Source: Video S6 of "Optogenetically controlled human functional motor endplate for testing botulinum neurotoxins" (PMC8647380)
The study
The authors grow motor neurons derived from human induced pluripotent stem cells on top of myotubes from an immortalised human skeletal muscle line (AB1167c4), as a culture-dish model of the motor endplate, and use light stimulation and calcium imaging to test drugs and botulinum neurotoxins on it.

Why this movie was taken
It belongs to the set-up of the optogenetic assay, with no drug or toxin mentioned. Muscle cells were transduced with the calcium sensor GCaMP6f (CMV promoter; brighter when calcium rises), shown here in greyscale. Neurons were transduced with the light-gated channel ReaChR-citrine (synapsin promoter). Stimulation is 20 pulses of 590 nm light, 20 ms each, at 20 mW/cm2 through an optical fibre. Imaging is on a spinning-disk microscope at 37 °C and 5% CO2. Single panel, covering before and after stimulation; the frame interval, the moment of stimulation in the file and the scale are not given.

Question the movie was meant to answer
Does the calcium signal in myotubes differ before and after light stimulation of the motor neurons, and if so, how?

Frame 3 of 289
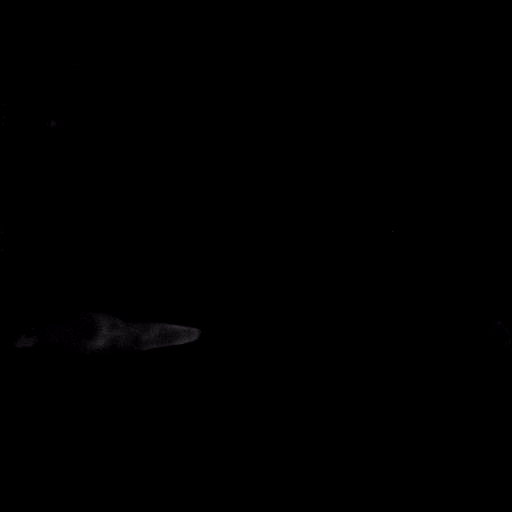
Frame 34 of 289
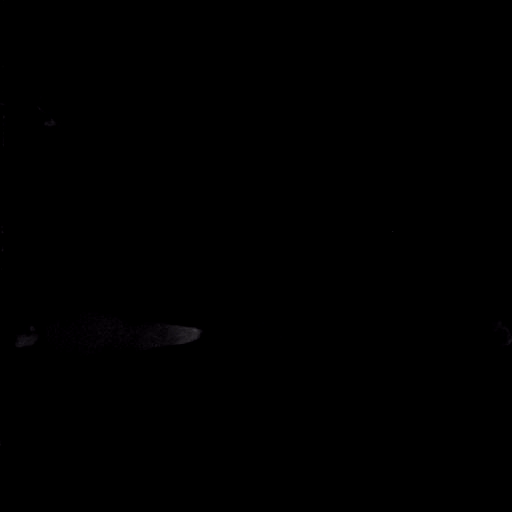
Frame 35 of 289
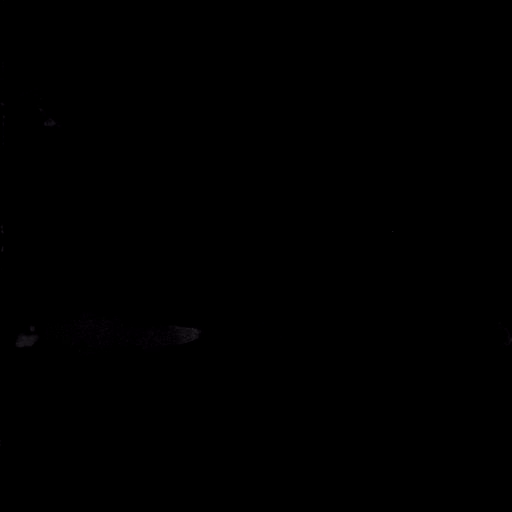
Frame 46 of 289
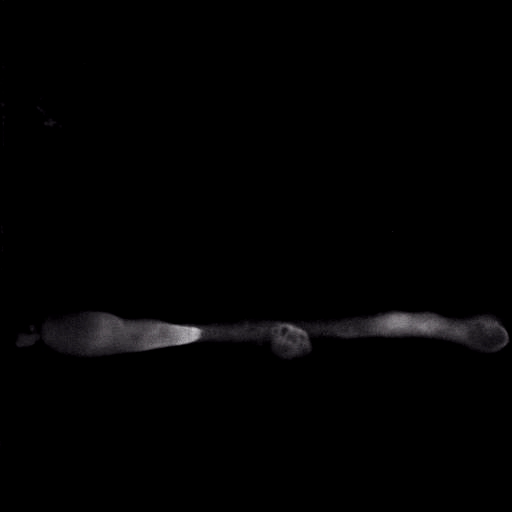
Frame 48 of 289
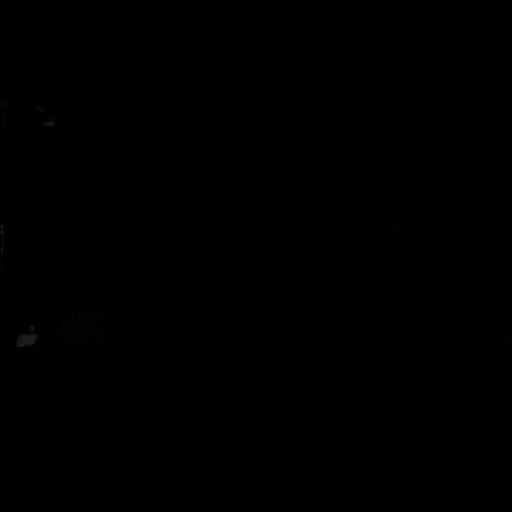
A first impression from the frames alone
The 'spontaneous' baseline firing could be driven by the imaging light through ReaChR. Seen: per the notes the muscle is almost invisible in the first two frames, then begins a rise at frame 3 and fires repeatedly before any caption (for example 46, 67, 93). Established: ReaChR is red-shifted but has a broad spectrum and still opens with blue-green light, and GCaMP6f must be excited by blue light. Inference: each exposure could depolarise ReaChR neurons, so the baseline may not be an unstimulated state. This would explain a busy baseline, a small change after the 590 nm caption, and firing that outlasts 20 pulses. The notes consider only network-driven spontaneous activity. A start at frame 3 may be chance, and the imaging wavelength and power are not given.

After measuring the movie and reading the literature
Does imaging light drive the resting muscle flashes?
Muscle cells in this nerve-muscle culture flash before the red light is given; blue imaging light could in principle be driving the light-sensitive nerves, but that was never tested, and similar cultures twitch under ordinary bright-field microscopy, so spontaneous nerve activity is the simpler account.

Whether imaging light drives the baseline cannot be decided from this material: there is no ReaChR-negative GCaMP6f culture, no series of imaging powers, and no recording of the neurons themselves.

The observation stands. In this one recording the muscle fires before the caption at frames 109-117, with peaks at 4, 20, 47, 67, 75, 93 and 102. Its dark start is mostly display clipping, and an event by frame 4 is expected a quarter to a third of the time. Figure 3d plots this same recording: 11 of 12 pre-stimulus peaks align. It puts stimulation near frame 124, later than the caption, so two events that seem to follow the caption are baseline in the figure. Those 12 events show no build-up during imaging, 6 in each half.

The proposed cause is physically reasonable. The authors call these neurons blue-light sensitive, ReaChR responds over about 500-600 nm, and GCaMP excitation light makes neurons with another red-shifted opsin spike. Of ten drug-free traces in Figures 3 and 4, three start with a burst and four more show early events. That part speaks against my reading.

On the other side, 2 of 2 bright-field coculture movies contract and the one dye movie fires. That these lack ReaChR is inferred, not stated, and the dye is normally excited by blue light too. Three of ten traces begin silent, and four of five regions in Video S7 are quiet for ten frames while one fires at once. Red light still roughly doubles the counts, in a second neuron line as well, so the neurons are not saturated; this does not exclude partial drive. TTX, curare and toxin block both explanations equally.

One control failed. Video S2, muscle alone, has only four distinct images in 101 frames, so I withdraw it and rely on the paper's statement that muscle alone is still.

I commit to mainly spontaneous nerve activity, as the authors say, at about 70%; a meaningful imaging-light share at about 25%; near-total light drive at about 5%. The nearest known work, PMC6066578, already shows this crosstalk for ChrimsonR. What remains new is only the caution for this assay. A ReaChR-negative coculture at several blue powers, or far-red contraction recording before and after blue light, would settle it.

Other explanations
1. Spontaneous activity plus a meaningful imaging-light share through ReaChR (about 25%). FOR: authors call the neurons 'blue-light sensitive'; ReaChR action spectrum peaks about 550 nm, usable about 500-600; imaging light at 435-460 nm spiked ChrimsonR neurons at 0.4 mW/mm2; 3 of 10 drug-free traces start with a burst; in S7, 1 of 5 regions (the round cell) peaks at frames 2 and 5. AGAINST: 3 of 10 traces begin silent; the other 4 of 5 S7 regions show nothing in the first 10 frames; 590 nm still roughly doubles counts (Fig. 3d' about 8 to 14; S7 figure, second line, Basal about 6 to 13), so neurons are not saturated; terminals gave minimal responses to imaging light in a check. Somata may lie outside the imaged field (inference). 2. Nearly all baseline is light-driven (about 5%): would require S1, S3 and S5 to be light-driven too. 3. Bursts at record start come from handling, perfusion or trace cropping: untested; S5 (dye) has a myotube bright at frame 1 and S3 (bright-field) jumps at frame 2, though codec start-up may contribute. 4. Muscle-autonomous firing: disfavoured by TTX/curare block and by the paper's statement that muscle alone is still; I could not verify that in S2. 5. Display artefact: explains the dark start, not the transients. TTX, curare and BoNT do not separate spontaneous from light-driven nerve firing.

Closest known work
PMC6066578 (opened), nearest: one-photon GCaMP excitation light depolarised and spiked ChrimsonR neurons; minimal effect at terminals. Same crosstalk; differs in opsin, mouse brain slice, and direct electrophysiology. PMC5090658 (opened): ReaChR spectrum with AAV2-hSyn, retina, no calcium imaging. PMC12831606 (opened): two-photon GCaMP imaging weakens later C1V1 responses; calls crosstalk a long-standing issue. PMC6516829 (opened): human nerve-muscle GCaMP6, glutamate-driven, no ReaChR. Seen only as search hits: PMC10244638, PMC5067533. What is left as new: only the application of a known caution to this human ReaChR/GCaMP6f endplate assay, without evidence that it occurs.

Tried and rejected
Onset at frame 3 as evidence: chance 0.23-0.33. Build-up under imaging: 6 vs 6. Dark start as biology: clipping. 'Small change after the caption': not borne out; one detector gives 11 peaks before frame 108 (three are small floor steps) and 22 in the next 107 frames, then 16 in the last 75. S2 as negative control: withdrawn; 86 of 100 consecutive frames identical, 4 distinct images, although an injected 2-pixel patch shift would register. Tubocurarine movie S7 as a light control: uninformative, since the drug blocks the readout. Misplaced tip ROI (flat): discarded. Word search in a check: failed its own positive check.

